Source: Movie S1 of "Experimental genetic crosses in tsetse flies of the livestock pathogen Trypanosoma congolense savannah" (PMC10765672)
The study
The authors infect tsetse flies (Glossina pallidipes) with mixtures of two lines of the single-celled parasite Trypanosoma congolense savannah, one expressing red and the other green fluorescent protein. They dissect the flies 14–40 days later and examine parasites from different organs to test whether this species can mate in the fly.

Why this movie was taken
It is an example from one cross, Gam2 RFP (red parent strain) × 1/148 GFP (green parent strain). It shows live trypanosomes from the proboscis (mouthparts), viewed by fluorescence microscopy after release from the tissue. The title card says 37 days post-infection; the caption says 37–39. Green reports GFP and red reports RFP; a cell with both would look yellow where the channels are merged. The file opens with a title card and its last usable frame shows a single green image; the order of any other views is not stated. Many frames are repeats. Frame interval and scale are not given.

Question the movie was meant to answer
Which fluorescent proteins do individual trypanosomes from the proboscis carry, and how are the cells shaped, arranged and moving?

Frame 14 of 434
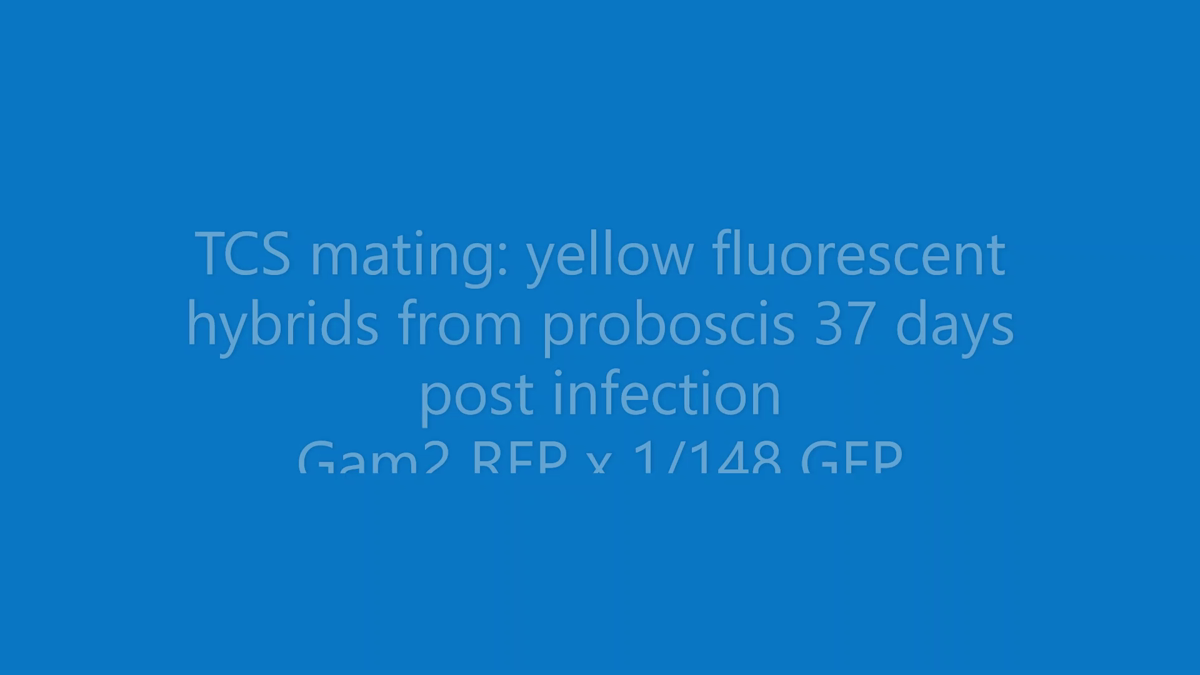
The system is a mixed infection of *Trypanosoma congolense savannah* in the tsetse fly, with one parent line expressing RFP (Gam2) and the other GFP (1/148). From other work, parasites first multiply as trypomastigotes in the fly midgut, then move forward through the foregut to the proboscis. There epimastigotes attach by the flagellum to the mouthpart lining, divide, and give rise to free metacyclics that infect the next mammal. Each cell swims with a single flagellum attached along its body.

In the related *T. brucei*, meiosis and gamete fusion take place in the salivary glands. *T. congolense* does not settle there, so the proboscis is a plausible mating site. A cell that inherited both transgenes would carry GFP and RFP together. Newly fused cells, or cells that had only exchanged cytoplasm, could also carry both, and overlapping neighbours could mimic this, so co-expression alone does not prove a genetic hybrid.

No trypanosomes are visible yet. The title card places the sample in the proboscis at 37 days post-infection, late enough for an established mouthpart population, and calls the cells hybrids. That is the authors' interpretation; reporter content, shape, attachment and motility remain to be seen.

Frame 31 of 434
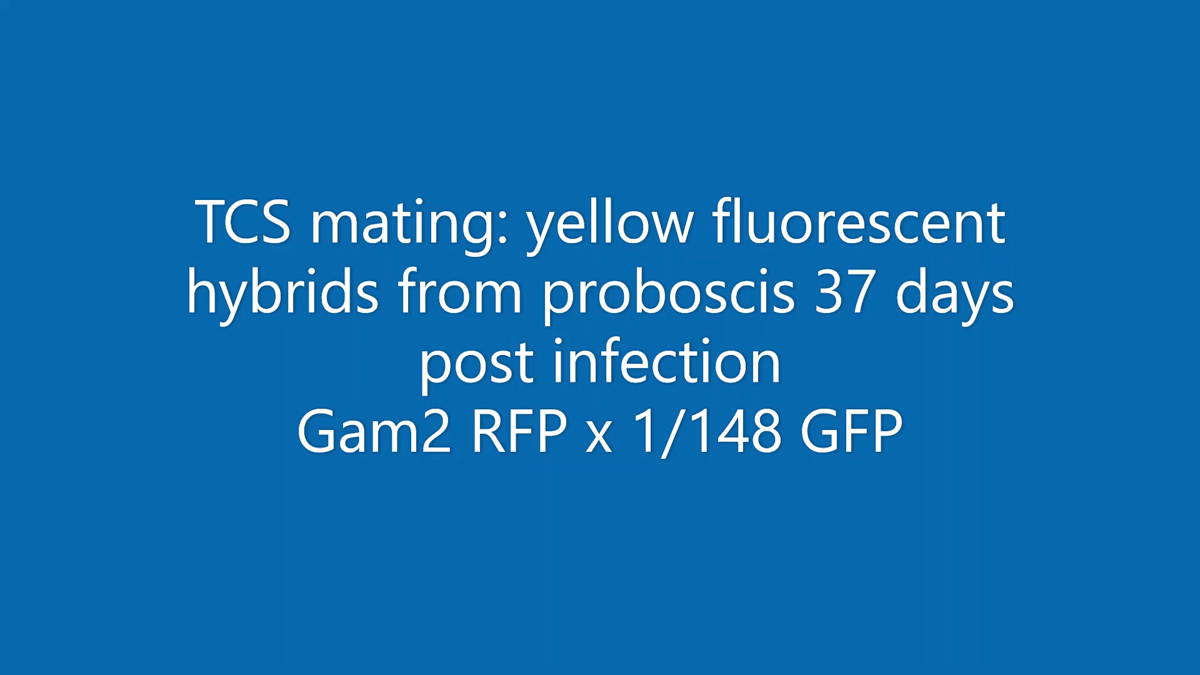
The trypanosomes have still not appeared: only the title card, now fully legible, fills this interval, so it adds no evidence about which reporters the cells carry, how they are shaped or how they swim. It confirms the cross, Gam2 RFP with 1/148 GFP, and the proboscis as the source.

The useful test to carry into the live views is whether both proteins fill the same cell body. If GFP and RFP are both made inside one trypanosome, their signals should share its outline and travel with it as it swims, whereas two overlapping parental cells should separate as their flagella pull them apart. If the channels are shown one after another rather than merged, that match will be harder to make, because a swimming cell moves between exposures.

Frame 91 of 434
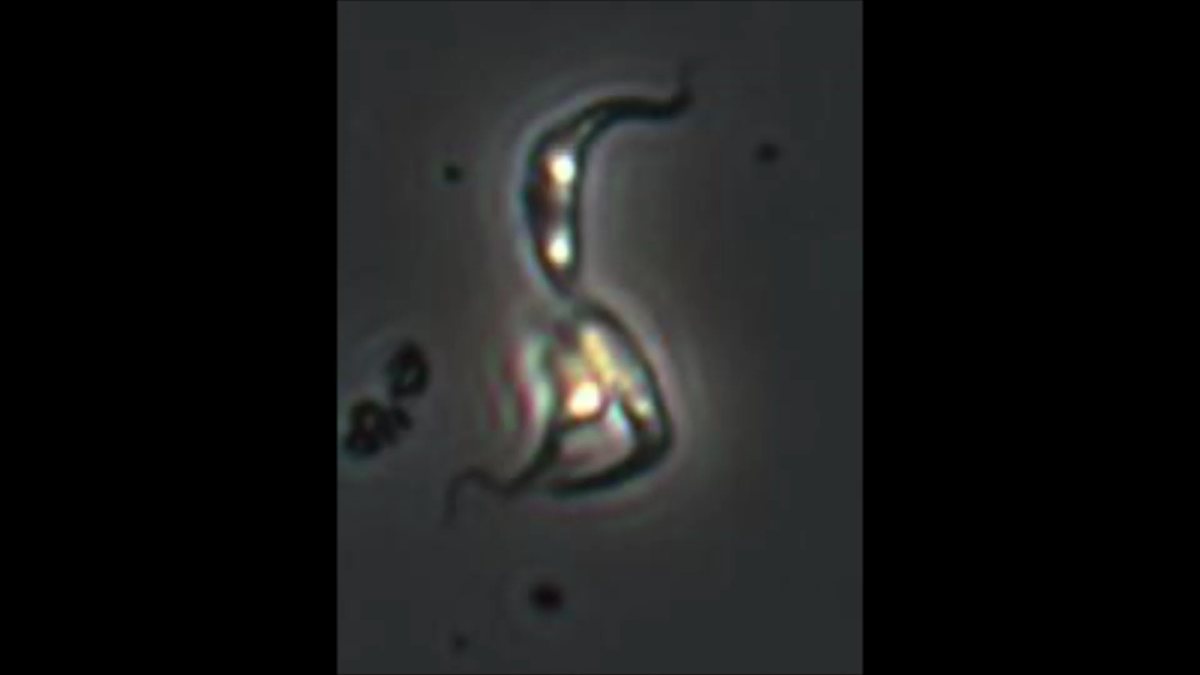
Living trypanosomes now appear, joined in a small group. The upper cell is slender and tapers into a thin, whip-like flagellar end, while its opposite end narrows to a point that meets a broader, looped body below. A second flagellum projects from the lower body, so at least two cells are probably present. The lower loop could be one strongly bent cell or two lying together.

The narrow join, with the flagellar ends pointing away from it, fits late division: the cleavage furrow of trypanosomes runs from the anterior end backward, and procyclic and bloodstream *T. congolense* stay joined last at their posterior tips. That layout was rare, however, in the asymmetric divisions of forms newly colonising the mouthparts (PMC5957336), so it cannot be assumed here. Simple adhesion or fusion could look similar, and one view cannot separate them.

The contrast here looks mainly like phase, so the bright spots inside the cells may be refractile inclusions or dense cytoplasm rather than reporter, and the warm tint over the lower body may come from thick or overlapping material out of focus. GFP and RFP content therefore remains unresolved.

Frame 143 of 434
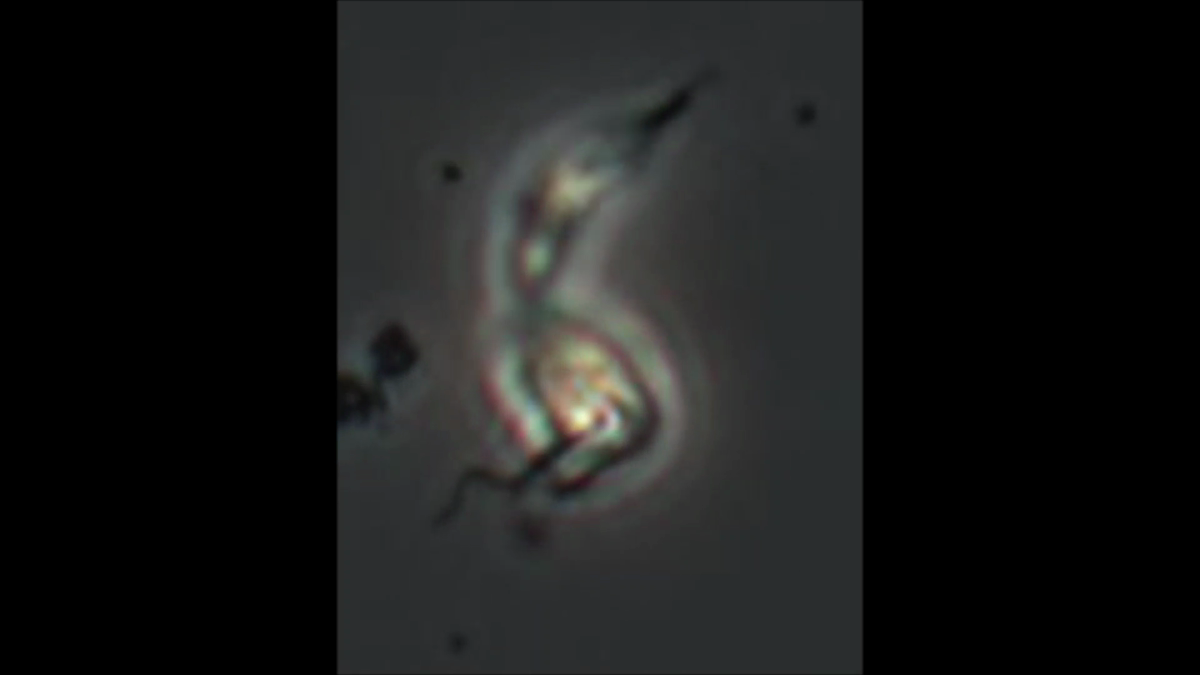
The joined trypanosomes are alive and beating but go nowhere: the upper cell flexes and its flagellar end straightens from a hook into an oblique point, while the narrow join to the lower body holds throughout. Dynein-driven flagellar bending probably powers this, with opposed pulls or sticking to the glass preventing net swimming; the individual waves are not resolved. A join that survives this tugging argues against chance overlap, but not between late division, firm adhesion and fusion, and cleavage does not visibly advance.

In the lower part, a rounded lobe swings outward, then folds back beside the curved outer body. Its partly independent movement favours two bodies lying together, although one looped cell flexing is still possible.

The upper cell's two bright spots briefly become one continuous streak and then reappear as two. So rapid a reversal fits a refractile cell body tilting through focus better than changing reporter content, so GFP and RFP remain unassigned.

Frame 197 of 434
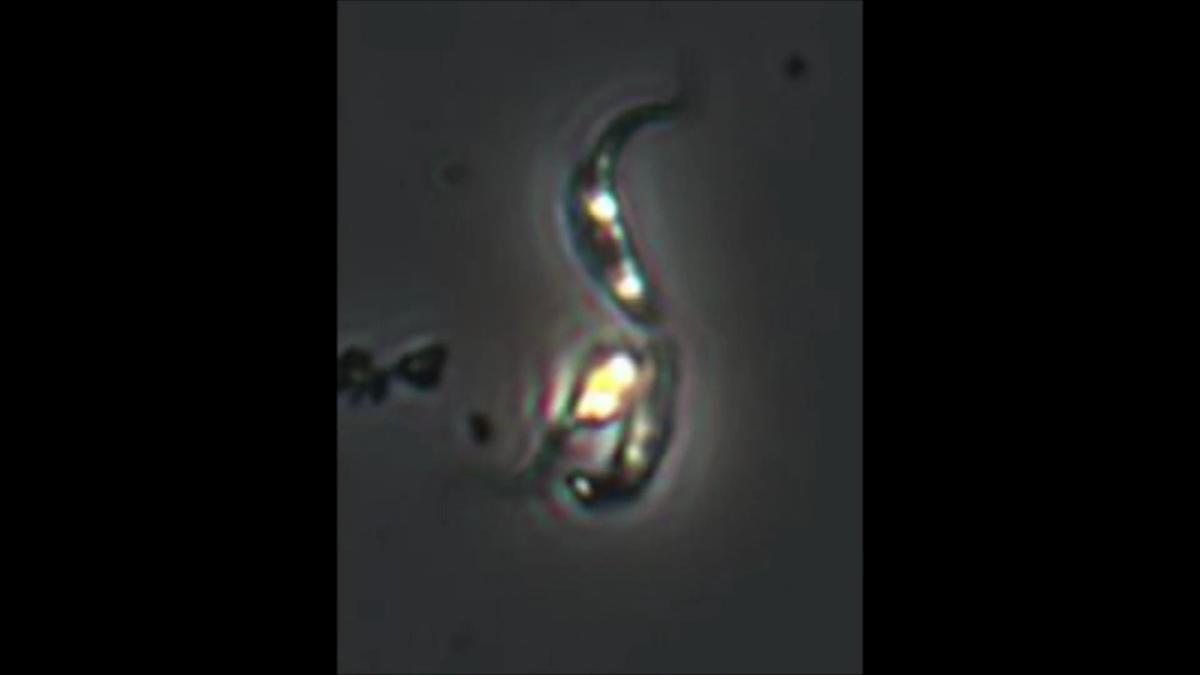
The upper trypanosome keeps flexing against its join. Its flagellar end hooks, straightens and hooks again, and its body finally tilts so that the posterior tip swings sideways over the lower part. The group pivots and shifts slightly but does not swim away, probably because the flagella pull against each other or part of the group sticks to the glass. By the end the contact is only a fine point, but the cells have not moved apart, so separation cannot be claimed.

The lower part now opens into a slender outer arm with its own bright inclusions and a thicker inner body, with a clear gap between them. This strengthens the case for two bodies there, perhaps making three cells in all, although one folded cell is not excluded.

Two bright spots persist in the upper cell once it is sharply focused, supporting a focus effect for their earlier merging. The lower body's warmer glow could reflect reporter or just thick, refractile cytoplasm; this view does not assign GFP or RFP.

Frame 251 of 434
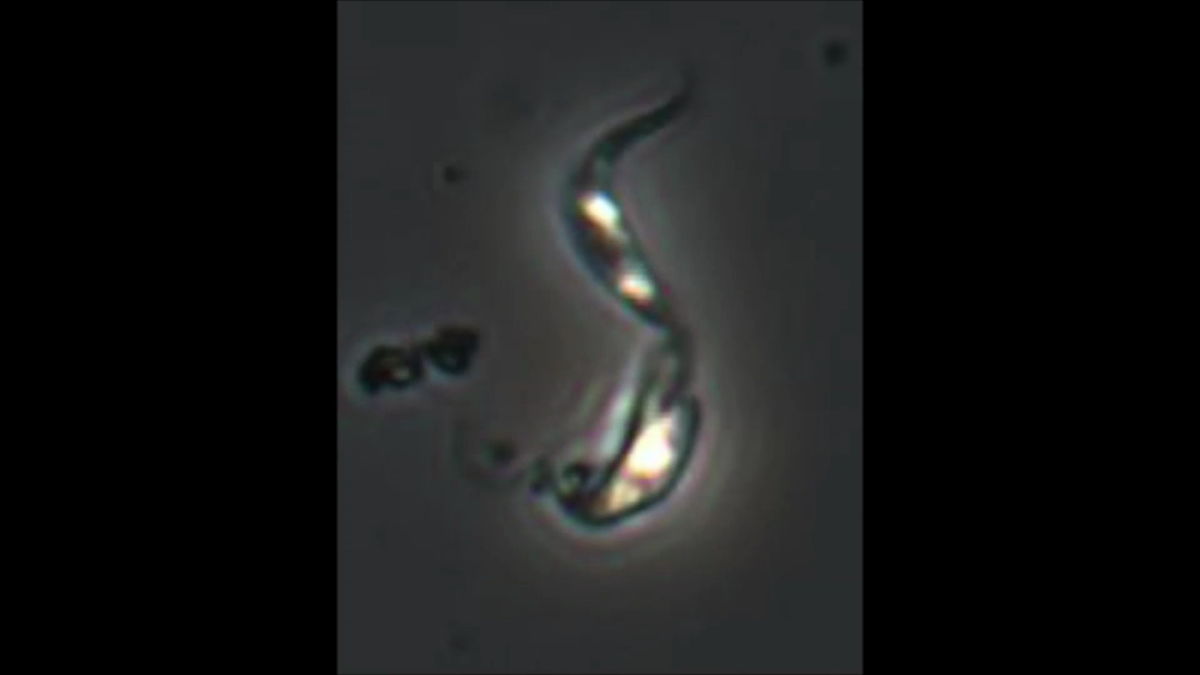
The lower part now behaves like two bodies hinged at one end. The thicker, bright one swings rapidly around the flagellar end of the slender arm and emerges on the arm's far side with a free, tapered tip. It then lifts more gradually until it lies against the arm again. This swing makes two adjoining cells, and three in the group, more likely, although a sharply folded cell could still look like this.

A thin flagellum projects near the hinge, so these two may be held near their flagellar ends with their opposite tips free. That would not fit division that leaves posterior tips joined last. Division is not excluded, though: in an asymmetric division of *T. congolense* seen as it colonises the mouthparts, a small daughter stays tethered to its mother through flagellar contact (PMC5957336). Here, however, the swinging body is no smaller than its neighbour. Flagellar sticking or entanglement is plausible; *T. brucei* gametes also interact through their flagella, but no fusion is visible here.

The upper cell stays attached to the arm through a narrow contact as its flagellar end flexes. The lower body's warm glow turns mostly white once it swings clear of the loop and comes into focus. The glow was as strong when the body was almost still, so it probably came from overlap or defocus; GFP and RFP remain unassigned.

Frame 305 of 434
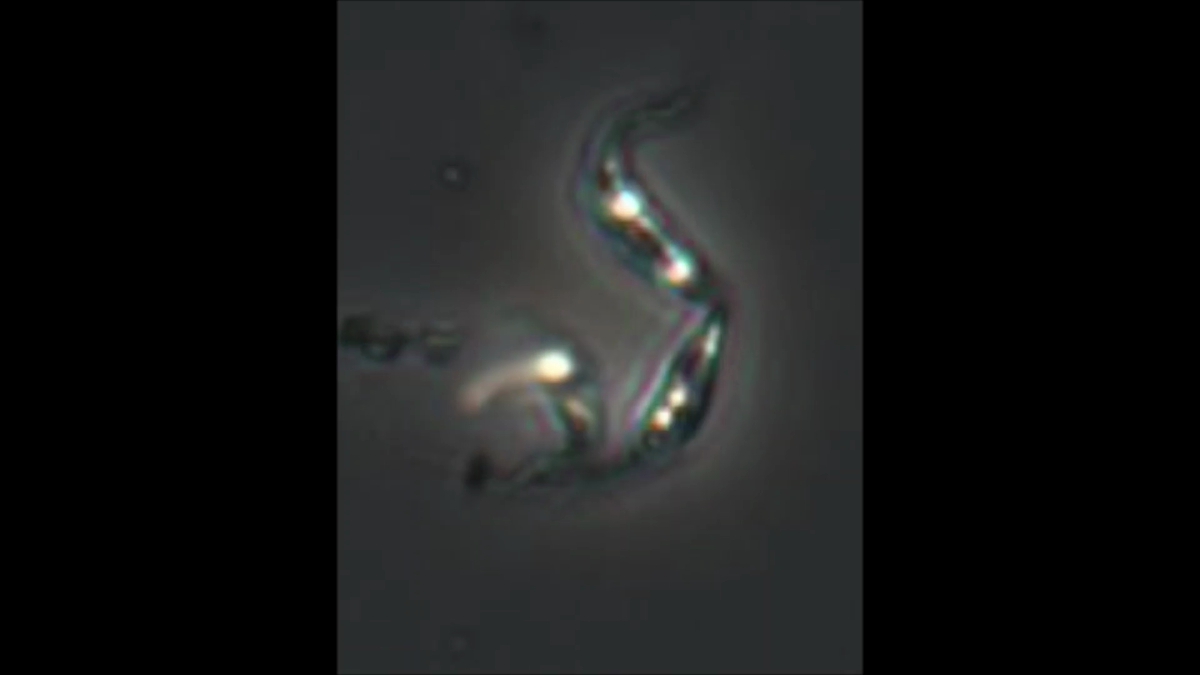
The lowest trypanosome swings away from its neighbour, opening the group enough to show three spindle-shaped bodies, so three cells are now the best reading. It first closes over the slender arm until the two look like one bright mass, then rapidly swings out as a bent, blurred body with its own bright spot. That reversal argues that the mass was overlap, not fusion, and shows how easily stacked cells could mimic one cell carrying both reporters.

The former arm is now clearly a whole cell, tapering from its join with the upper cell to a thin flagellar end. These two pivot sharply about their tips but stay joined; a brief apparent gap was probably loss of focus. Their tip-to-tip layout fits late division, though adhesion remains possible. The third cell stays tethered near the middle cell's flagellar end, more like flagellar entanglement or sticking. The dark granule beside the flagella probably does not hold them, because it drifted up after the cells were already linked.

The swinging cell's free tip looks warm only where it is blurred, while its bright spot is nearly white, so the tint fits defocus and GFP and RFP remain unassigned.

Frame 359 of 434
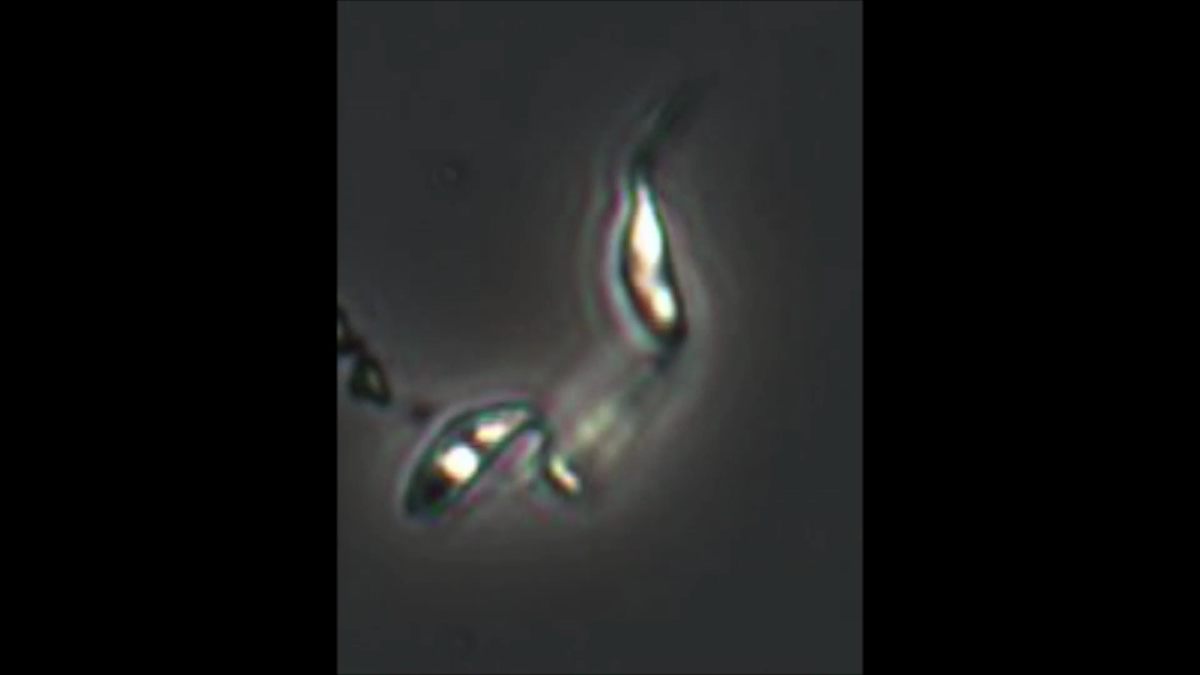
The lowest trypanosome finishes its fast swing and then holds almost still, while its neighbours keep beating. It settles beyond the middle cell's flagellar end as a sharp, curved body with a blunt free tip. The pause may mean its flagellum is briefly quiet or its body has stuck to the glass. Its end toward the middle cell curls back, and the middle cell's thin flagellar end reaches it, supporting contact through flagella. The dark granule is no longer evident at that contact for most of this time, further weakening it as an anchor.

The upper and middle cells open and close the angle at their tip-to-tip join. The middle cell then whips suddenly into a blur while the upper cell stays sharp and nearly straight. That difference supports separate cells driven by separate flagella; the blur hides whether their join holds.

The settled cell's bright spot is white now that the body lies flat and alone, as expected of a refractile inclusion, so its earlier warm tint probably came from overlap and defocus. GFP and RFP remain unassigned.

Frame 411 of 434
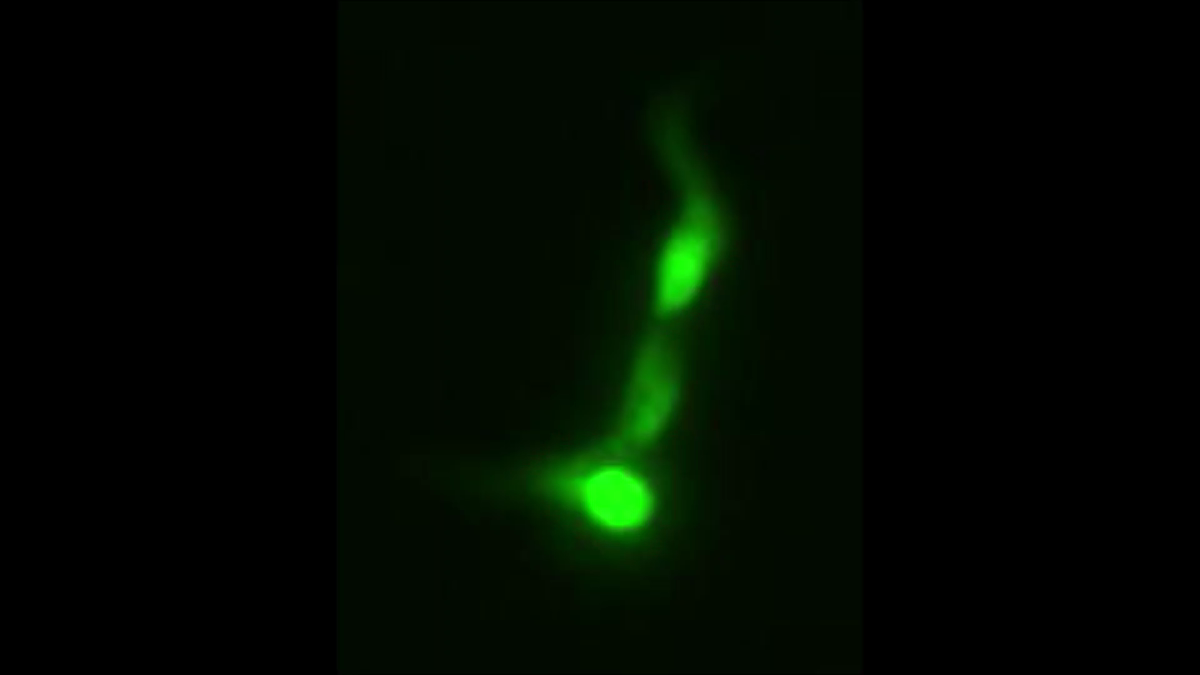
All three trypanosomes carry both reporters, which settles the question left open so far. In two-colour fluorescence each body glows yellow to orange. The RFP view and then the GFP view show the same three bodies, with signal reaching into their thin flagellar ends. At first the lowest cell lies curved and in full profile with both signals filling its own outline, so overlap between a red and a green parent cannot explain it. A darker patch where its bright spot lay is probably an inclusion that excludes both proteins.

The GFP-to-RFP balance differs: in full profile the lowest cell has about a third more GFP than the upper one for nearly equal RFP. An end-on view cannot cause that difference. Bleed-through is also unlikely, because in other movies of this cross GFP-only cells are almost dark for RFP, and RFP-only cells for GFP. Reporter expression or maturation may vary between cells. Hybrids inheriting both transgenes, perhaps dividing as sisters, are the favoured reading; recent fusion or cytoplasmic exchange remains possible.

The lowest cell swings to a compact round profile and brightens. It is probably tipped end-on, though rounding up is possible. The group keeps beating through most of the two-colour view, then barely moves through the RFP view. The chain otherwise persists, and no fusion or separation is visible.

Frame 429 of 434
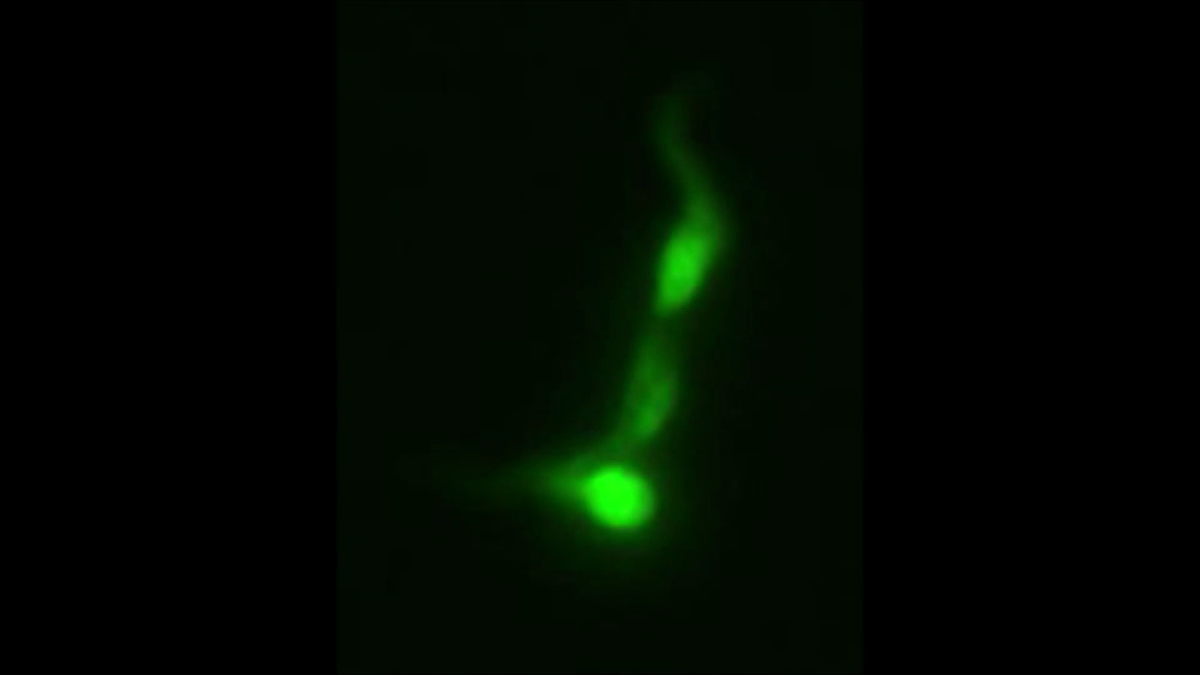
All three trypanosomes hold almost the same pose, still linked in a chain, with no fusion, cleavage or separation. Successive GFP images differ in brightness, so this is probably not one frozen picture. The flagella may have quietened, perhaps under the excitation light, or the exposures may be too close together to catch a beat.

GFP fills each body and its thin extensions, as expected of a soluble protein spread through the cytoplasm. The mottled middle cell probably has organelles that exclude it. GFP dims by about a fifth in all three cells together while the background barely changes, more like photobleaching than a change in expression, which would be slow and differ between cells.

The lowest cell's round profile seems to run into a faint, tapering extension, favouring an elongated cell tipped end-on over one that has rounded up, although the extension could be the middle cell's flagellar end. Optical depth would add to its brightness in this pose, and its centre is too bright to measure here, but depth does not explain the higher GFP-to-RFP balance it already showed in full profile. Co-expression still stands, but genetic exchange would need genotyping to prove.

